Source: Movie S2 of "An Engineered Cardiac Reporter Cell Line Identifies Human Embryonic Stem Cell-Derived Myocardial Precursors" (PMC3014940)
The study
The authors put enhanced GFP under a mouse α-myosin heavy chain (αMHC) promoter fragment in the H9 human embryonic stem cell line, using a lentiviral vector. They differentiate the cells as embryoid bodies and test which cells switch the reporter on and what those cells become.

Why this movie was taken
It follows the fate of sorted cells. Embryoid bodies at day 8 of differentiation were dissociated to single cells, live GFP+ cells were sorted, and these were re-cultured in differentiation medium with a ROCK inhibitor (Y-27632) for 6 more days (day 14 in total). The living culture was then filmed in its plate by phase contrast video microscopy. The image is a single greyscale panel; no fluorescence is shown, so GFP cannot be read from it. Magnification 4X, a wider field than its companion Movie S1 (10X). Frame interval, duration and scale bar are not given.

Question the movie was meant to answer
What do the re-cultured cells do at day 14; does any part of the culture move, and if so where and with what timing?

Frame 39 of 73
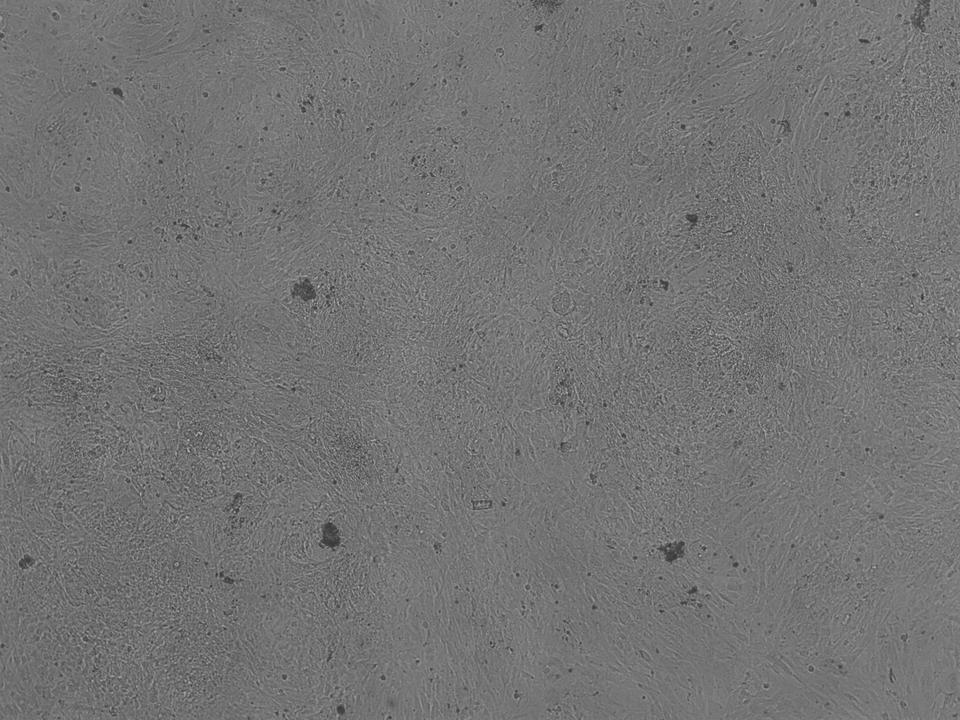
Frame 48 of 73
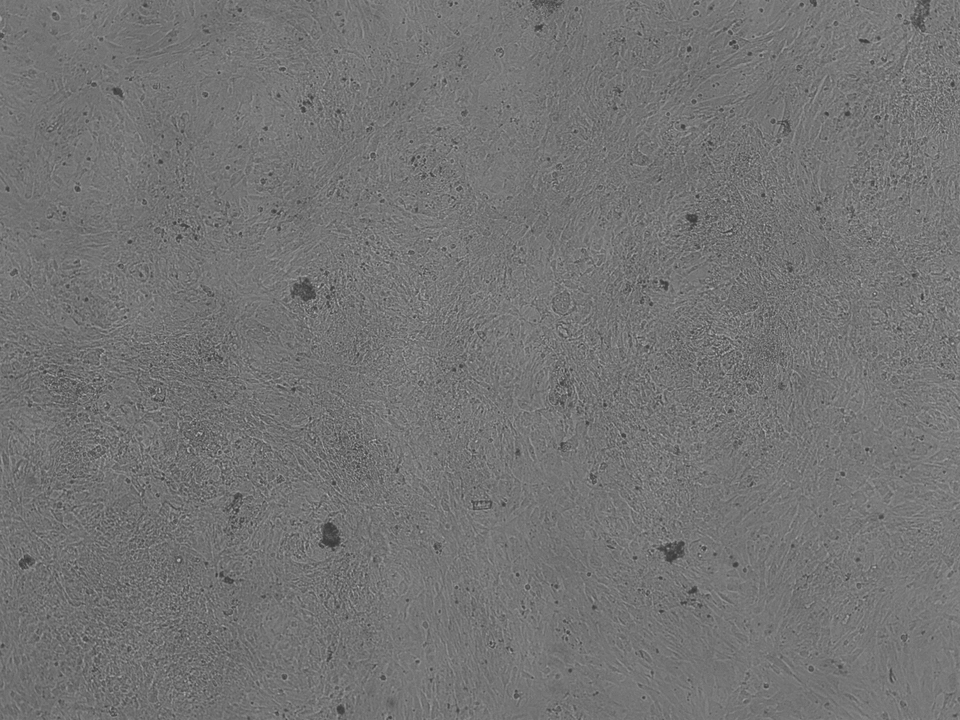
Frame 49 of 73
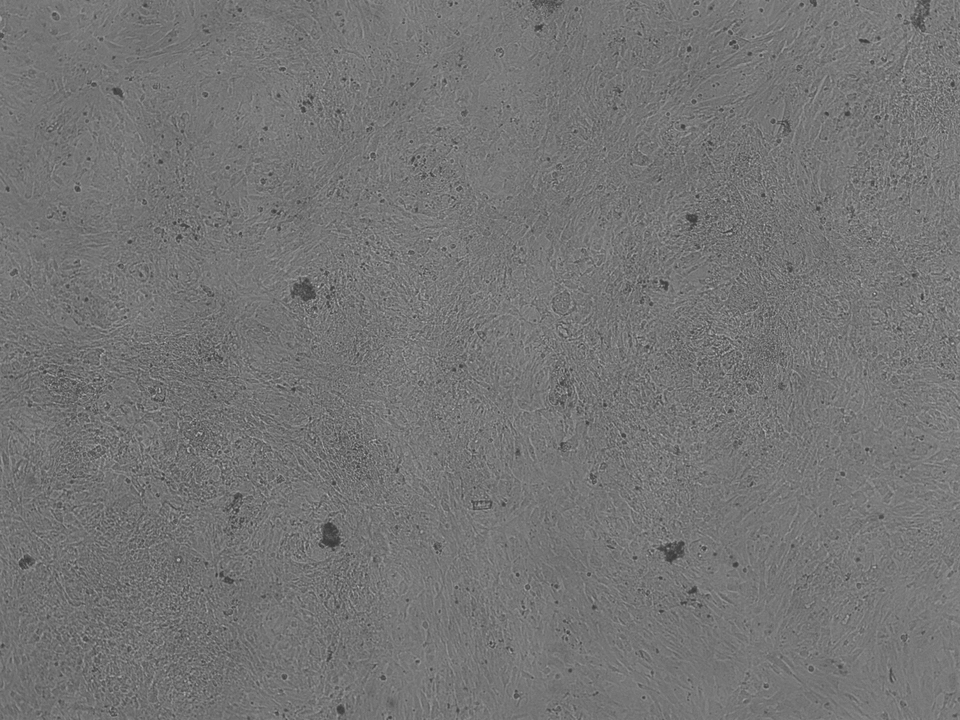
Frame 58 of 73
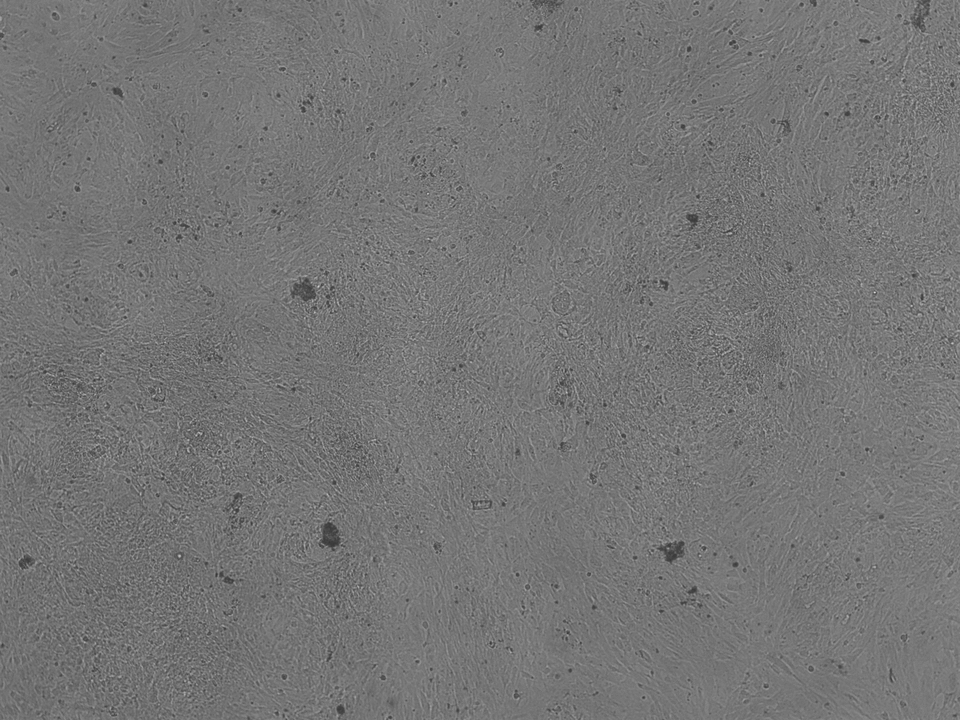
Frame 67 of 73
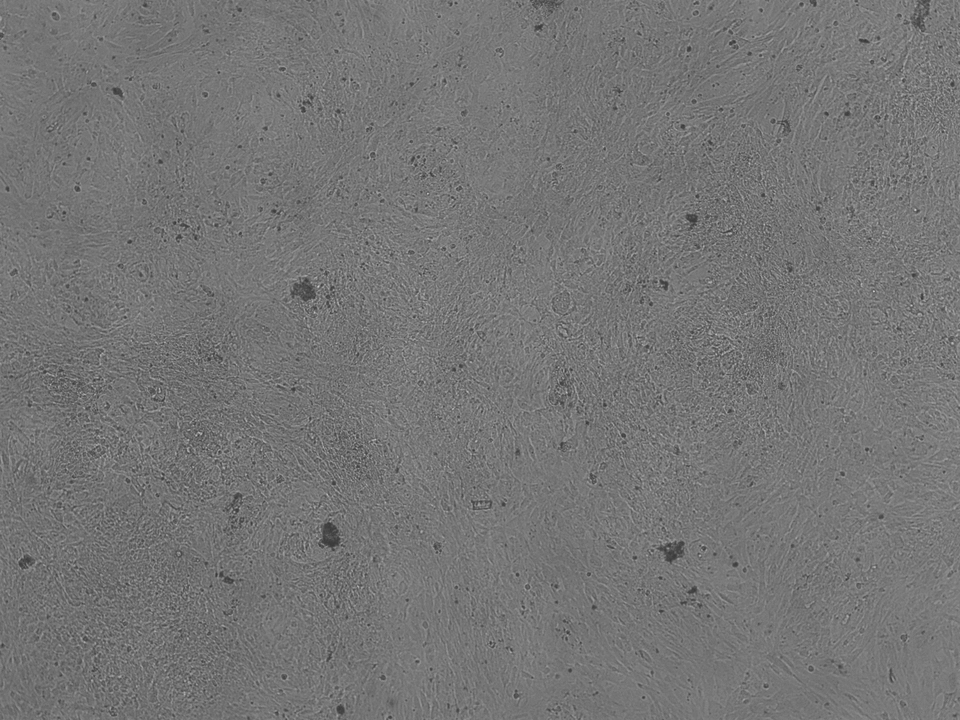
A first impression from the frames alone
The leading site of the beat reverses from the patch to the band and stays reversed for three beats. Seen: the patch side contracts before the band at 39 and 52. The band leads at 58, 63 and 68. Three consecutive beats in the new order make a sampling accident unlikely. Established: the fastest site in coupled myocytes usually paces the rest, and the origin of the spontaneous impulse can move between sites. Inference: a second pacemaker in the band took over, or two weakly coupled pacemakers slipped past each other. The background only asks whether and when the culture moves, so a change of leader within a few beats goes beyond it.

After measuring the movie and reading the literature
The heartbeat's starting side flips mid-movie
In one dish of beating heart cells grown from human stem cells, the beat starts on the left in the clearly caught early beats, then starts on the right in the last three, and the rhythm is faster once the right side leads.

The deciding experiments cannot be run on this file: there is no electrical signal, no cut between the two sides and no time scale. One test I could run went against me. A delay that stays constant before the switch holds in the best pulse fits but not across all 48, so I no longer rely on it.

What is seen is still clear. The cells beat about every six frames and each contraction lasts one or two, so order shows only when a frame catches a beat beginning. That happens in 6 of 12 beats. In three (frames 20, 39, 52) the left moves first. In the last three (58, 63, 68) the right moves first. Differences are 9 to 31 times the resting noise. The five beats at frames 3, 9, 27, 33 and 46 cannot be ordered directly, and the one at 14 is weakly left first. The last three beats are right first in 48 of 48 fits.

The order is graded rather than a step. At 39 and 52 contraction falls off from left to right; at 58 and 63 it falls off from right to left, with the clump patch in between. So the patch is the middle of the route and does not trail the band by a frame until 68. The last two intervals, about 5.0 and 5.2 frames, are shorter than the seven between beats 2 and 9 in every fit.

Drift in one steady direction rules out a reversed segment and makes three swapped pairs very unlikely, though the last pair alone is not excluded. Row-wise readout cannot reverse.

The best account is that a second source, inside the right band, took over a coupled sheet. I put this at about 0.75. Two loosely coupled groups slipping past each other remain possible at about 0.17: their intervals before the switch are only weakly correlated. The graded order and shared speeding up argue against it. What caused the switch is untested; an even 1% brightening shortly before it means a disturbance is not excluded.

Movie S1, the only other movie, shows both orders too, once each in two clear beats of five.

The source paper mentions only multiple foci. Relocation of the pacing region between beats is known in stem-cell heart cultures (PMC8920264). What is left is an unreported example in one culture from sorted precursors.

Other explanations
1. Two weakly coupled pacemakers slipping phase: about 0.17 (raised). For: the pre-switch lag is not proven steady; weak interval correlation. Against: the lag shows no consistent trend before the switch (-0.06 to +0.09 frame per beat across shapes); both sides shorten together afterwards; the order is graded through the middle in both directions, where two separate groups should give a step.

2. Swapped, reversed or spliced frames: about 0.03. Drift is monotone, excluding a reversed segment. Combined log likelihood ratio against all three pairs (58/59, 63/64, 68/69) being swapped is 20.7. Singly they are 6.5, 10.4 and 3.8, and 68/69 falls to 1.2 and 0.2 with other smoothing, so that pair alone is not excluded.

3. Sampling or row-by-row readout of a synchronous beat: below 0.02. Regions on the same rows differ within a frame, and a fixed readout cannot reverse.

4. Variable excitation-contraction delay: about 0.03. PMC7511828 reports contraction order departing from electrical order; unlikely to reverse a whole field for three beats as the interval shortens.

5. Outside disturbance as trigger: not an alternative to the switch, and not excluded. Brightness rises evenly by about 1% at frames 49 and 56, just before it, and falls at 72-73.

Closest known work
NEAREST: PMC8920264 (opened): pacemaker translocations in 2D stem-cell-derived cardiomyocyte cultures, where the pacing region relocates between consecutive beats and then stays. Same phenomenon and cell class; electrical recording and long series. Left as new: only that it occurs in a sheet from sorted day-8 alphaMHC-GFP+ precursors, seen as a reversal of contraction order, with a shorter interval after it.

PMC9135279 (opened): software detecting the same translocations.

PMC9541716 (opened): mouse cultures; the origin switches often, and larger changes of origin follow longer intervals. Here the interval at the switch is ordinary and later ones are shorter, so its takeover-after-slowing account is not clearly matched.

PMC5339708 (opened): hESC sheet, source stable over 20 min, moving over days.

PMC7511828 (opened): motion and field potentials in human iPSC sheets; contraction order can differ from excitation order.

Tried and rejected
Claim withdrawn: a steady +0.37 frame delay for eight beats followed by a jump. It holds in the best-fitting pulse shapes (sd 0.04-0.11 in the top five) but not across all 48 (median sd 0.23), and beat 46 is left first in only 52%. Claim narrowed: smooth slowing of the left site before the switch; the fits give an uneven rise and fall. Claim narrowed: the new leader is faster 'immediately'; only the last two intervals are clearly shorter. Whole-frame differencing shows beats but not order, and the raw intensity-SD map has slanted streaks of unknown origin, so displacement was used. Frame 3 was not used for timing because the opening frames are poorly encoded. No speed is given, since time and length scales are missing.

